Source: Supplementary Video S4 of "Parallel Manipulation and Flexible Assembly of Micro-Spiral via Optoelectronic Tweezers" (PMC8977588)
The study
The authors use optoelectronic tweezers on micro-spirulina, a natural spiral-shaped organism (52 to 360 µm long, thread about 5–8 µm thick, coil about 25–36 µm wide). The spirals lie in deionised water in a 150 µm deep chip between an ITO glass electrode and an ITO electrode coated with light-sensitive a-Si:H. An AC voltage is applied (10 Vpp, 100 kHz in the paper's transport tests; not restated for this movie). Patterns from a digital projector change the electric field locally where they hit the chip.

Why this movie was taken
To test control of several spirals with moving light spots. It is a microscope colour camera view with LED illumination and no fluorescent marker. Dark coils are micro-spirulina; bright discs are projected light. Some samples also contain 20 µm polystyrene beads (round). The file may join several clips with different spirals. No clock or scale bar is visible in the first and last frames; the frame interval and playback speed are not stated.

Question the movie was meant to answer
What happens to the position, orientation and arrangement of the spirals as light spots are projected and moved?

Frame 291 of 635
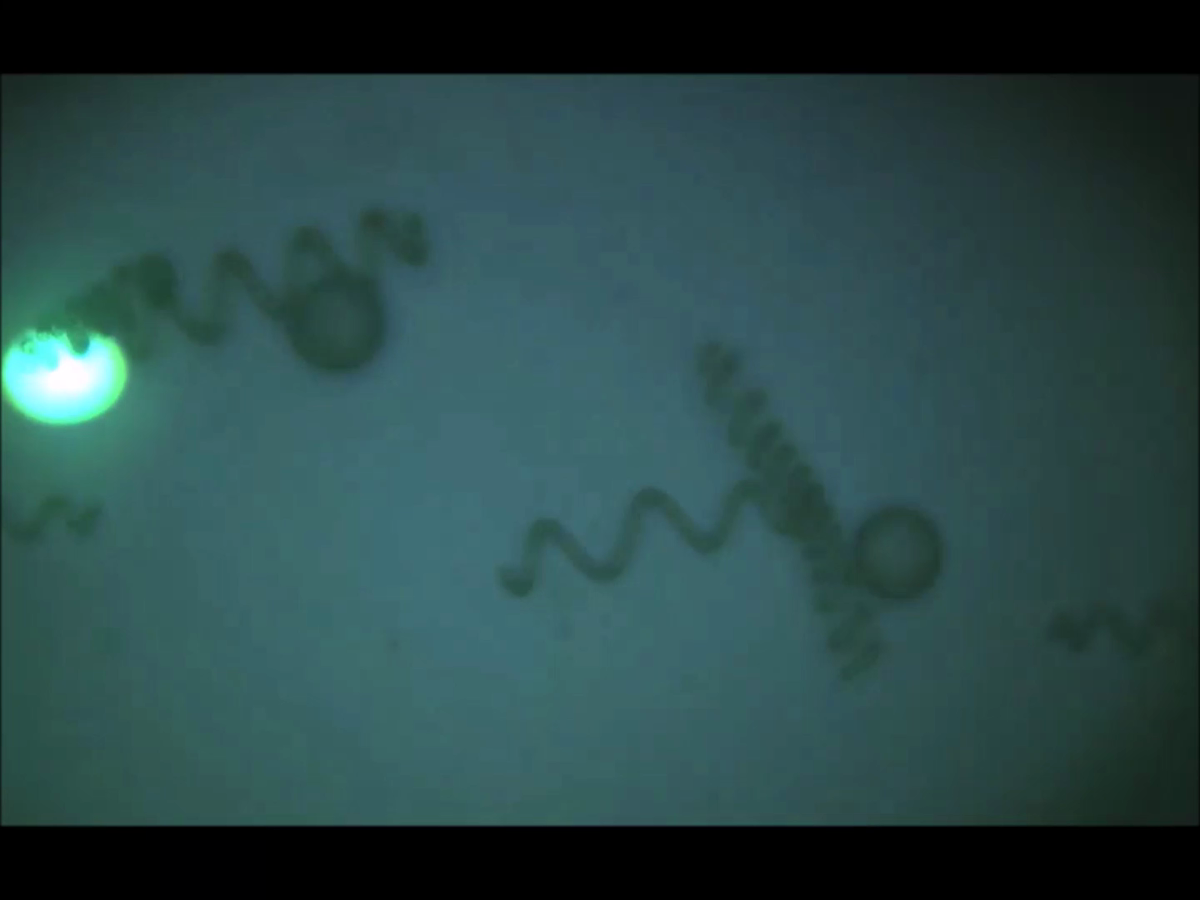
Each dark coil is a trichome of the cyanobacterium spirulina: a single file of photosynthetic cells joined end to end and wound into a helix, with pigment and cell thickness probably supplying much of the contrast. Spirulina filaments can glide while rotating in other settings, but one frame cannot show whether these are alive or motile.

The experiment uses the filament as a polarizable body. Light makes the a-Si:H conductive, concentrating the AC field above the spot. In cells generally, ion-rich cytoplasm inside an insulating membrane polarizes strongly in low-conductivity water, so dielectrophoresis should pull the trichome toward the strong field and turn its long axis along the local field. The movie tests whether moving the light moves, turns or regroups the spirals.

Now one end of the upper filament assembly meets the lit spot, with dark thread cutting into its rim, so that end is placed to feel the strongest gradient; whether it is attracted or pushed is not yet visible. The denser coils there may be a second, overlapping trichome. Away from the light, an open helix meets or crosses a tightly wound one, showing how much pitch varies. Round beads lie against the tight helix and the upper assembly, and could add drag if attached.

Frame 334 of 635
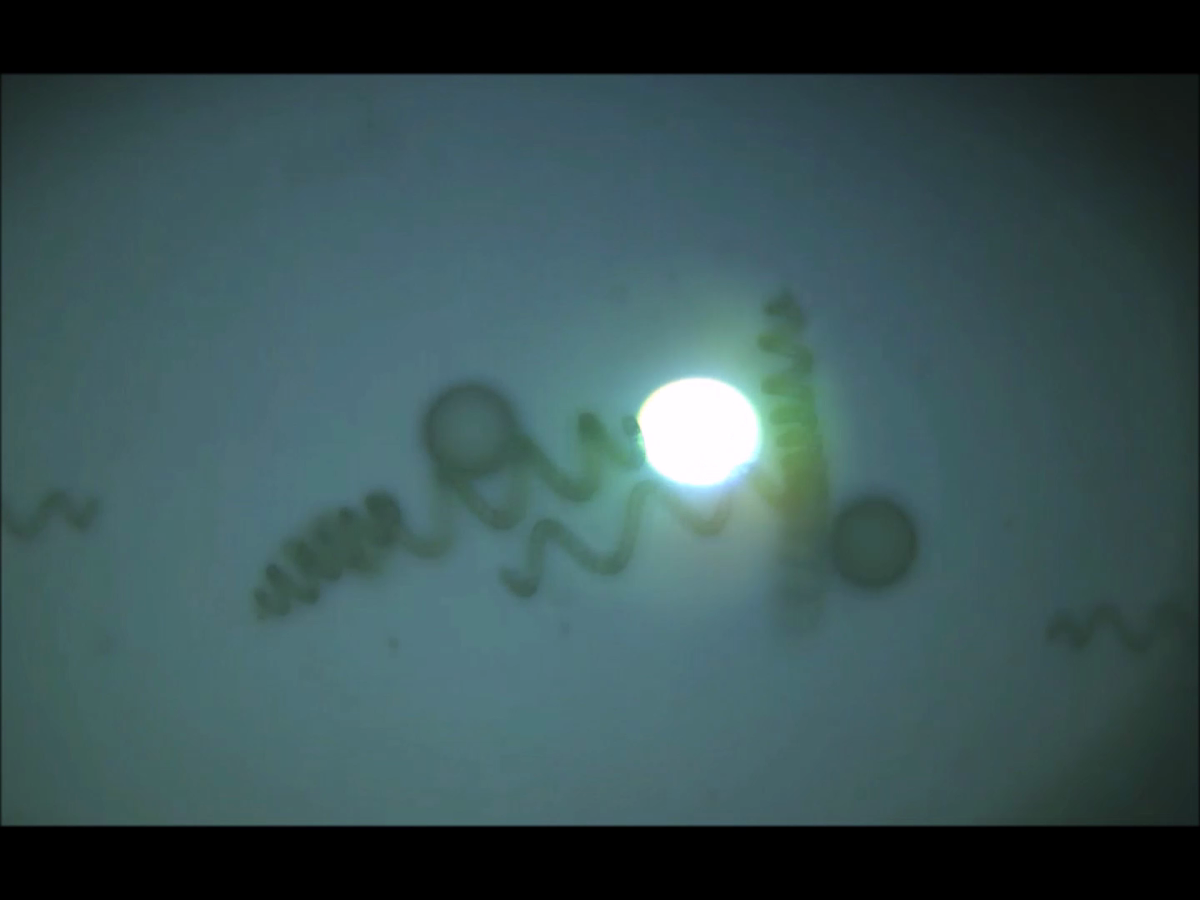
The light spot captures the upper trichome, as expected of positive dielectrophoresis, settling the earlier question of attraction or pushing. Its tightly coiled end follows the spot toward the neighbouring spirals. When the spot shifts to the other side, the open-coiled end is drawn in instead, and the filament swings round with the dense end trailing. Because either end can lead, the pull probably acts on whichever cells lie in the steepest field gradient, with little sign of a directed gliding response.

The dense and open coils stay continuous throughout, so they are more likely one trichome of uneven pitch than two overlapping ones. Its bead travels along, so it is attached or entangled.

As the spot touches its tip, the tight helix pivots nearly upright in view while its far end blurs, suggesting that this end tilts out of focus, perhaps along the field between the electrodes. The open helix crossing it barely shifts, possibly adhering to the surface. Of the two distant spirals, the farther one does not move, while the one nearer the light's path shifts by just under a thread thickness toward a passing spot and stays there, consistent with a pull that fades with distance.

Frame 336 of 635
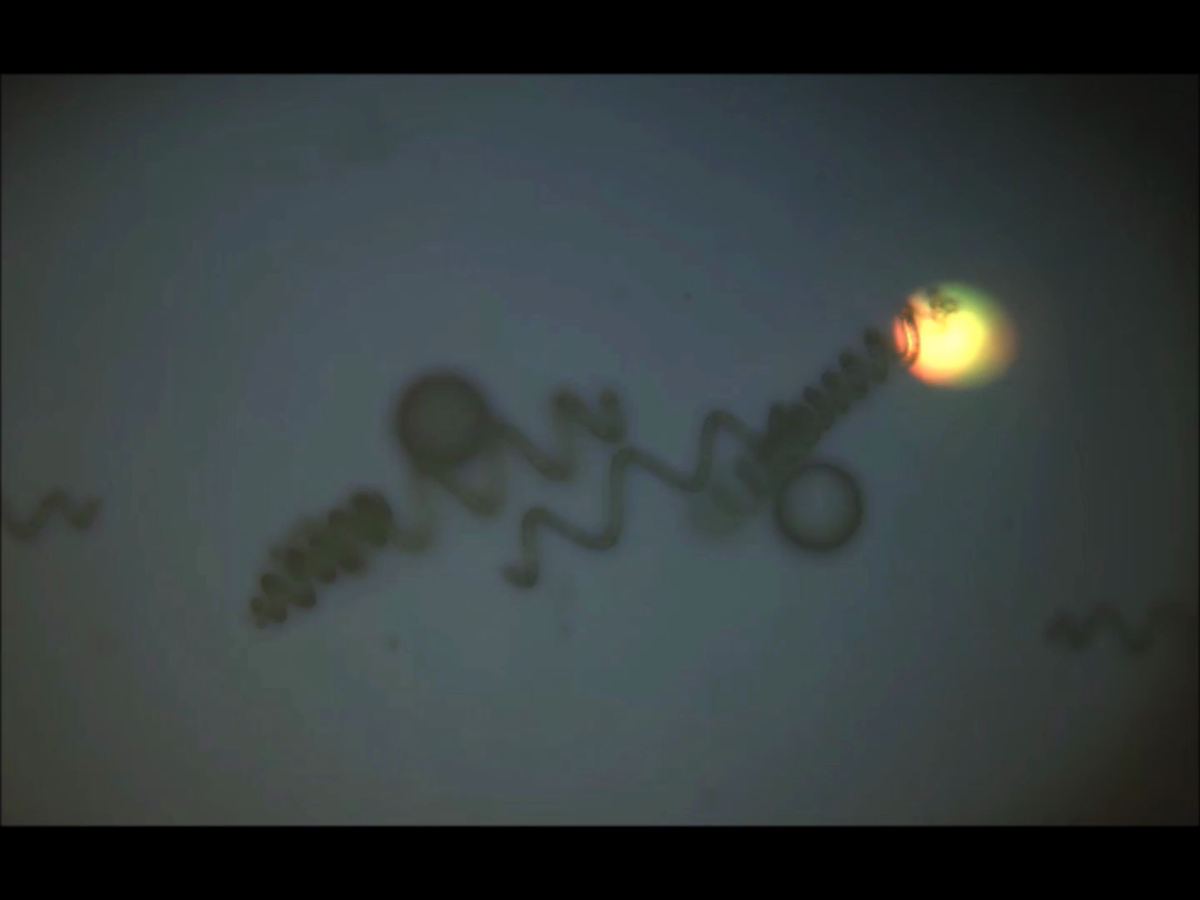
The tight helix is now the captured trichome. Once the spot reaches its near end, the terminal turns enter the light, and as the spot moves on they go with it, swinging the helix from nearly upright to a steep diagonal. Turns visible inside the lit disc, not just at its rim, strengthen the case for positive dielectrophoresis. The helix turns almost as a stiff rod, its far end sweeping the opposite way, so the pull on a few end cells is transmitted through the joined cell file, probably against viscous drag.

That far end remains blurred, consistent with a persisting tilt. The bead follows the lower half even as it swings away, suggesting attachment. The helix pivots roughly where the open helix meets it, so the two may be entangled or joined there, yet the open helix barely shifts.

The upper trichome does not follow the departing spot and settles back slightly, so its hold depended on nearby light rather than lasting adhesion.

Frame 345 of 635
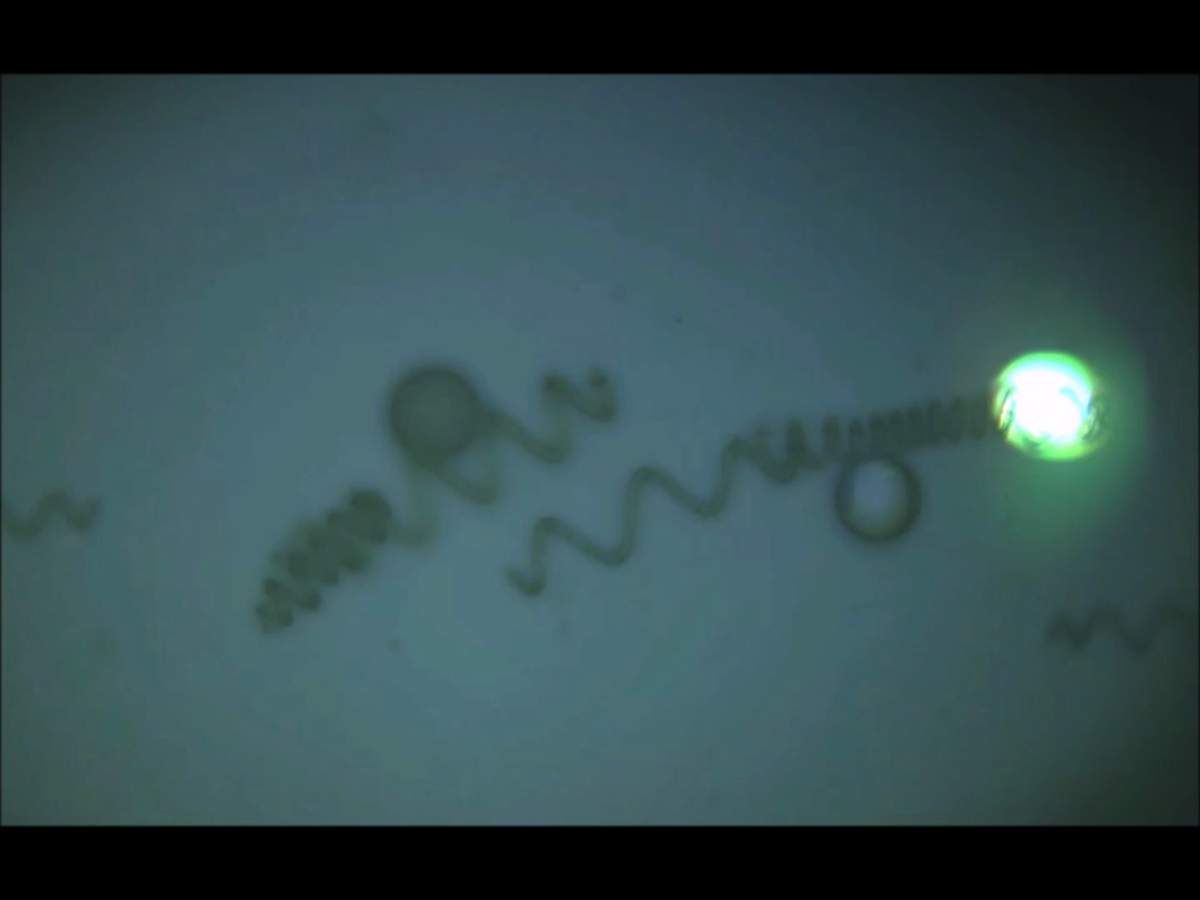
The captured helix is drawn into line behind the spot and then pulled along its own axis, as expected if positive dielectrophoresis holds its end cells while drag and a distal anchor resist. It first swings quickly from diagonal to nearly level with its bead almost still. Helix and bead then advance together by over half a bead diameter, further support for attachment. After that it only creeps, and turns span the lit disc, so capture is secure.

Straightening also revises an earlier reading: the tight and open coils now run into each other through turns of intermediate pitch, so they are probably one trichome of uneven pitch, not two crossing helices, though end-to-end entanglement remains possible. The blurred "far end" has gone, so it was perhaps a tilted bend at that junction, pulled flat. Crowded turns there spread apart, and the open coil shifts most near the junction and least at its free tip, suggesting spring-like extension against drag or adhesion. The distant spirals barely respond.

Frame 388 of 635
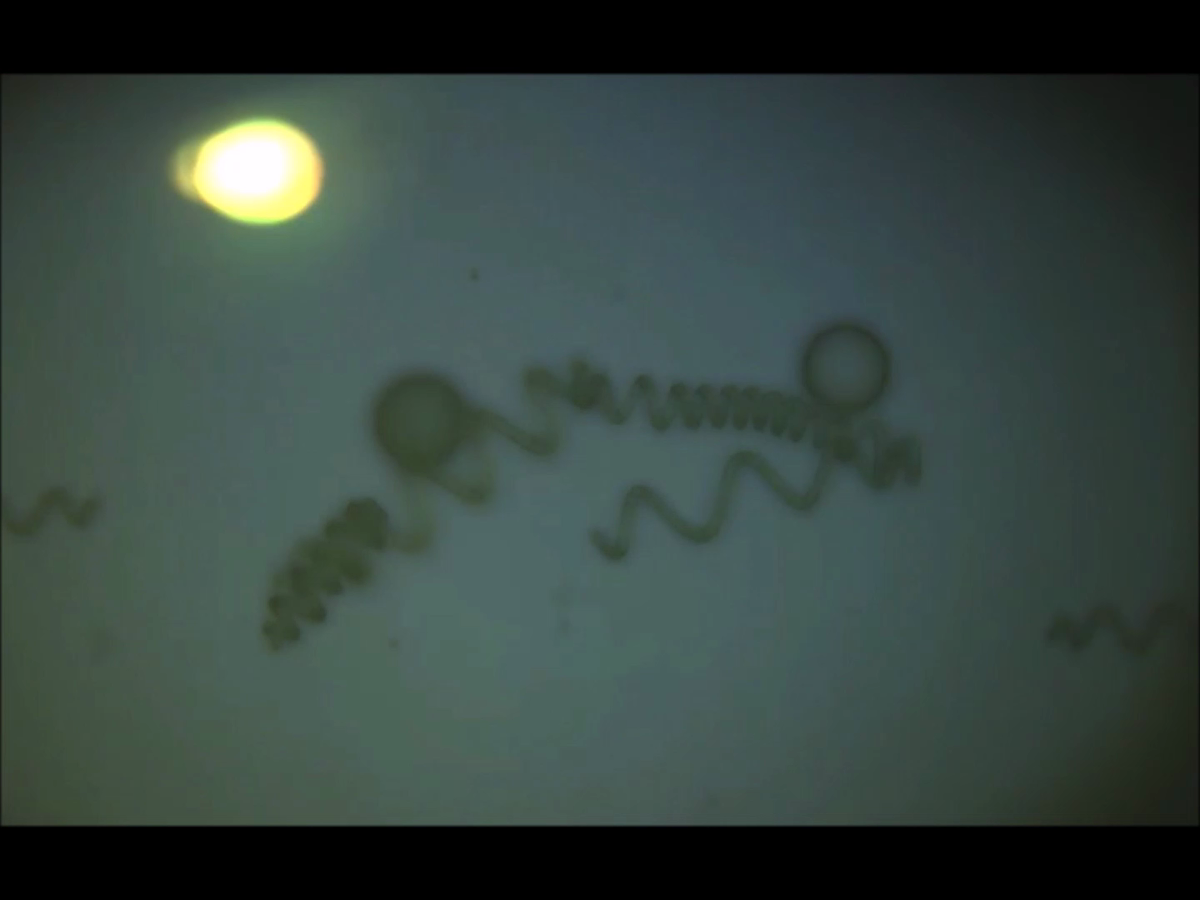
The light first tows the whole tight-and-open filament, then leaves it, and the filament begins to fold back on itself without the light. At first the spot leads the tight end outward, and the open coil's free tip, nearly fixed before, slides about a bead diameter and stops. Its hold was therefore weak adhesion or drag, not a firm anchor.

The tight helix then turns steadily by about 70°, to just past upright, while the spot is out of view or about three bead diameters or more away. Elastic recoil of the straightened junction probably drives this; forces between the polarized limbs are another possibility. Only afterwards does the light catch the helix tip and carry it over to point back toward the upper trichome. The open coil turns only 10–15°. Bending concentrates at the junction, where crowded, blurred turns reappear. This supports the tilted-bend reading, although two entangled filaments could hinge similarly. The bead stays on the same flank throughout, good evidence of attachment.

On its way round, the spot also tugs the upper trichome's dense end. The helix tip now meets or overlaps the upper trichome's open end; binding is not shown. The distant spirals stay put, so bulk flow is an unlikely cause.

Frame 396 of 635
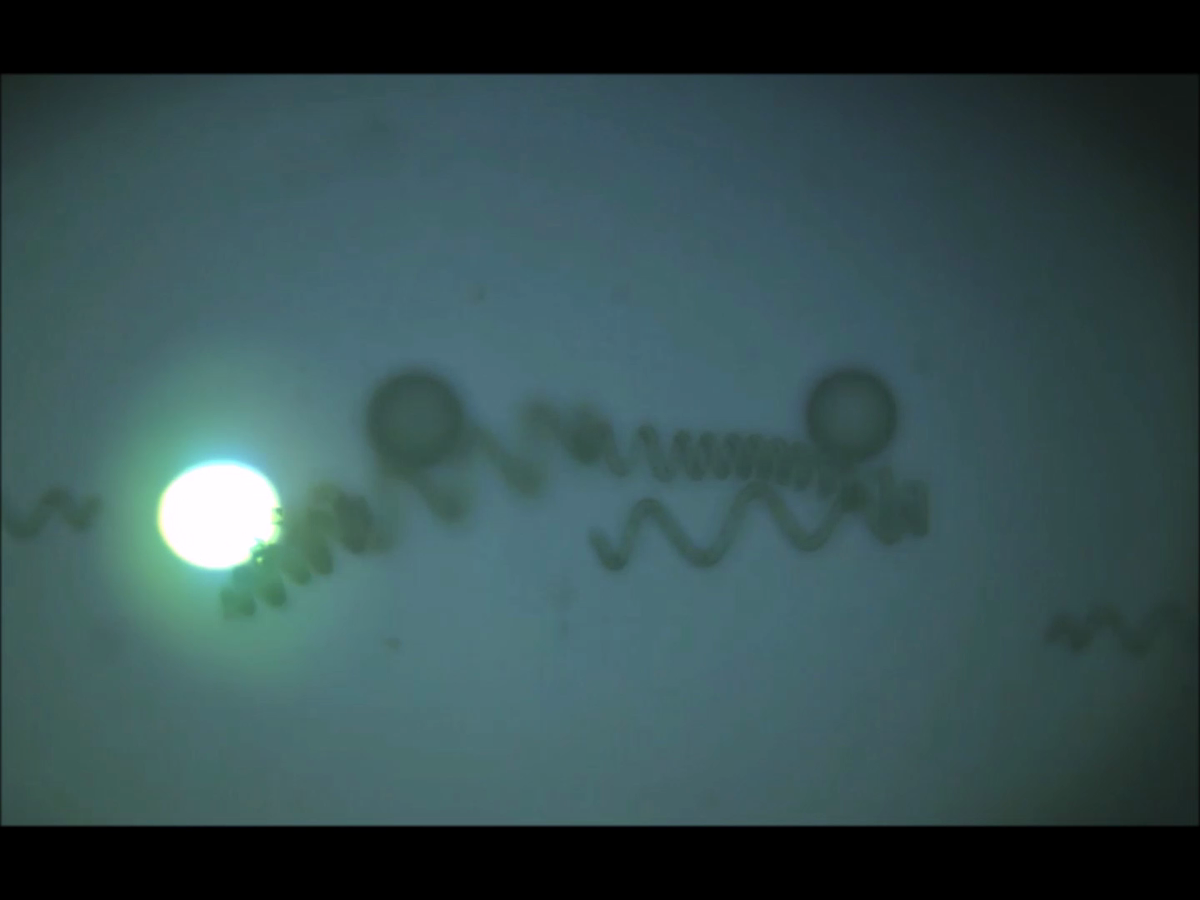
The light spot recaptures the upper trichome by its densely coiled end. As the spot moves from beyond the tip to the coil's flank, the end swings after it, turning the coil about 15–20° toward level while the inner end and bead shift little. Turns lie inside the lit disc and then at its edge, again favouring positive dielectrophoresis. The rest of the trichome probably acts as a flexible, draggy tether.

Meanwhile the tight helix, far from the spot, drifts steadily toward its own open coil with its hinge and bead, by about half a bead diameter. This sideways movement is not toward the light, so elastic closure at the junction, or forces between limbs polarized by the background field, is likelier than a direct pull. The upper trichome's open end shifts the same way by nearly as much, and the helix tip stays overlapped with it. The two filaments therefore behave as if linked there, by entanglement or local adhesion, although both blur, probably through a height change. The distant spirals hardly move, so bulk flow is unlikely.

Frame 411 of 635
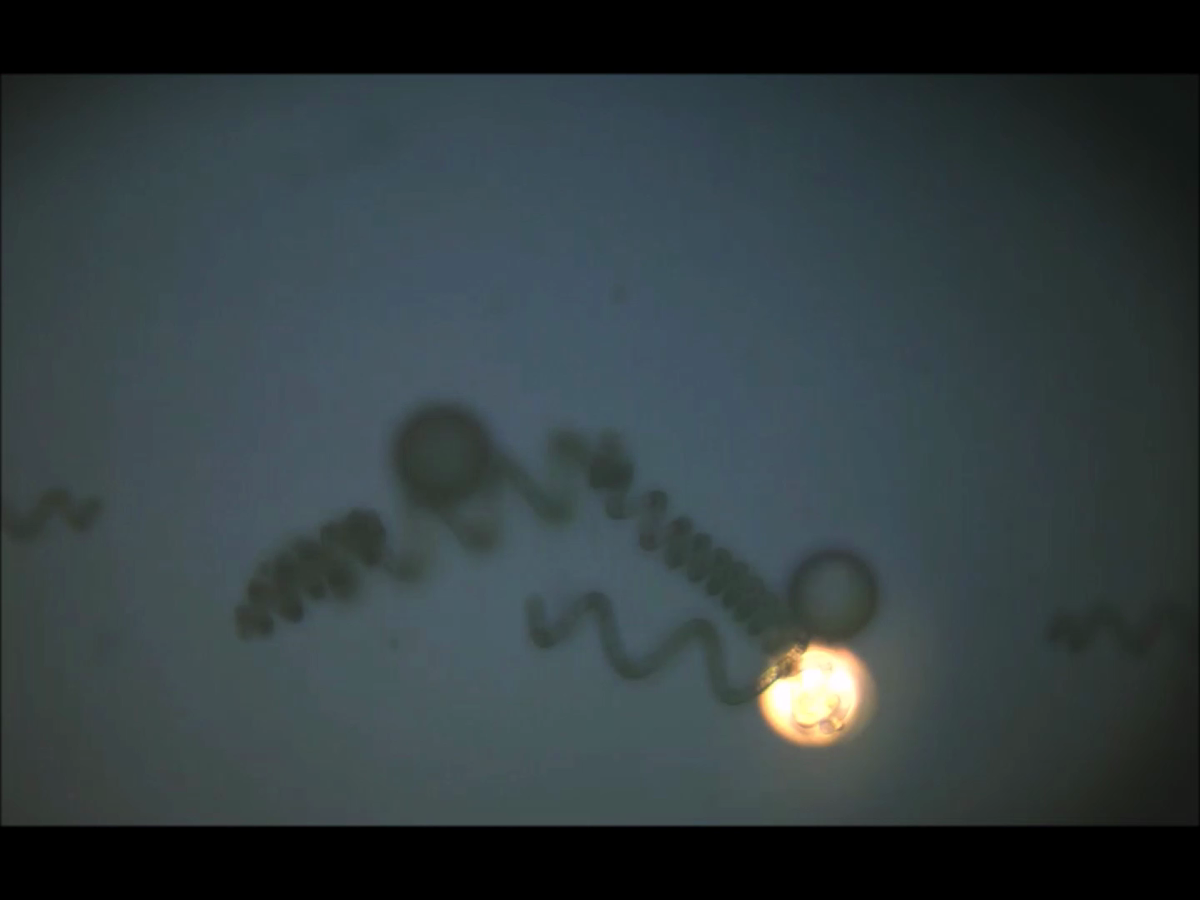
The light spot now moves the folded trichome as a unit, first through its open limb and then its hinge. After visiting the dense coil and the meeting point of the two filaments, it crosses the open coil to its far side, and the hinge swings that way with its bead by about two bead diameters, in successive steps of similar size. The swing continues until the hinge lies in the spot with turns inside the lit disc, consistent with positive dielectrophoretic capture.

The tight helix rotates about 30° around its tip, and the open coil turns similarly while its free tip slides outward. The fold therefore shows no further closure to support limb attraction. The tight tip stays overlapped with the upper trichome's open end, and both shift the same way by nearly half a bead diameter. The upper trichome's bead moves by about as much and stays displaced. The pull thus passes from one filament to the other, so entanglement or local adhesion probably makes the pivot.

The tight helix's bead follows again. The distant spirals hardly move, arguing against bulk flow.

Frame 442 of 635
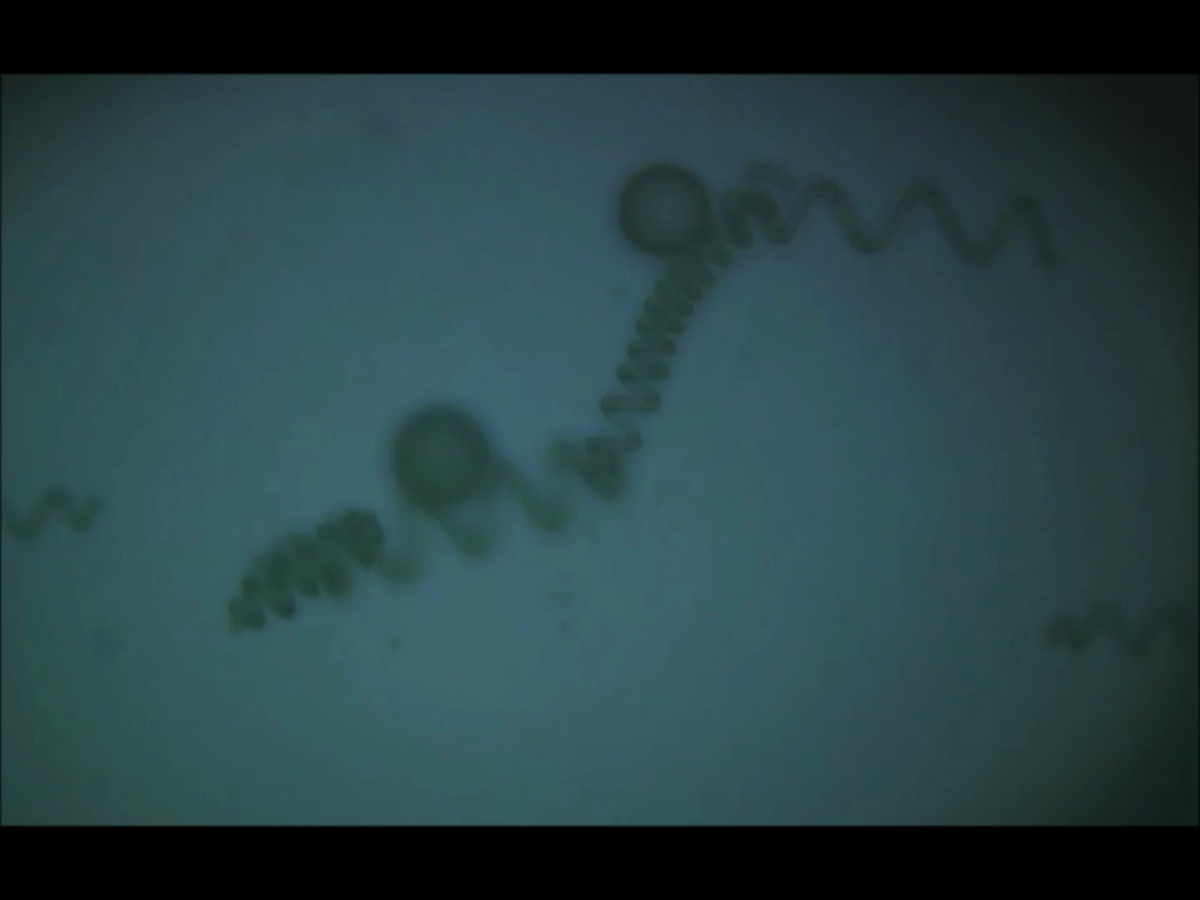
The light spot pulls the fold open by catching the trichome first at its hinge, then at the open coil's free tip. As the spot moves to the far side, the hinge sweeps quickly upward with its bead and the tight helix turns through roughly 70°, then climbs further to near upright as the light crosses the hinge. The tight tip stays overlapped with the upper trichome's open end, and that trichome's bead shifts by about a quarter of its diameter as the helix climbs, strengthening the case for a link as pivot.

Next the spot reaches the open coil's tip. Thread crosses the lit disc as this limb swings outward, consistent with positive dielectrophoresis. The tight helix leans back by about 15° and the upper bead returns at the same time, so the pull passes through the hinge and beyond it. The limb ends nearly level with no spot in view. The hinge angle widens from a narrow fold to about 110°, so the junction is highly compliant, and the three limbs now trace a Z.

During the sweep, a short coiled stub projects past where the open coil leaves. This reopens the possibility of two entangled filaments, which I had judged less likely, though a kinked loop could look similar.

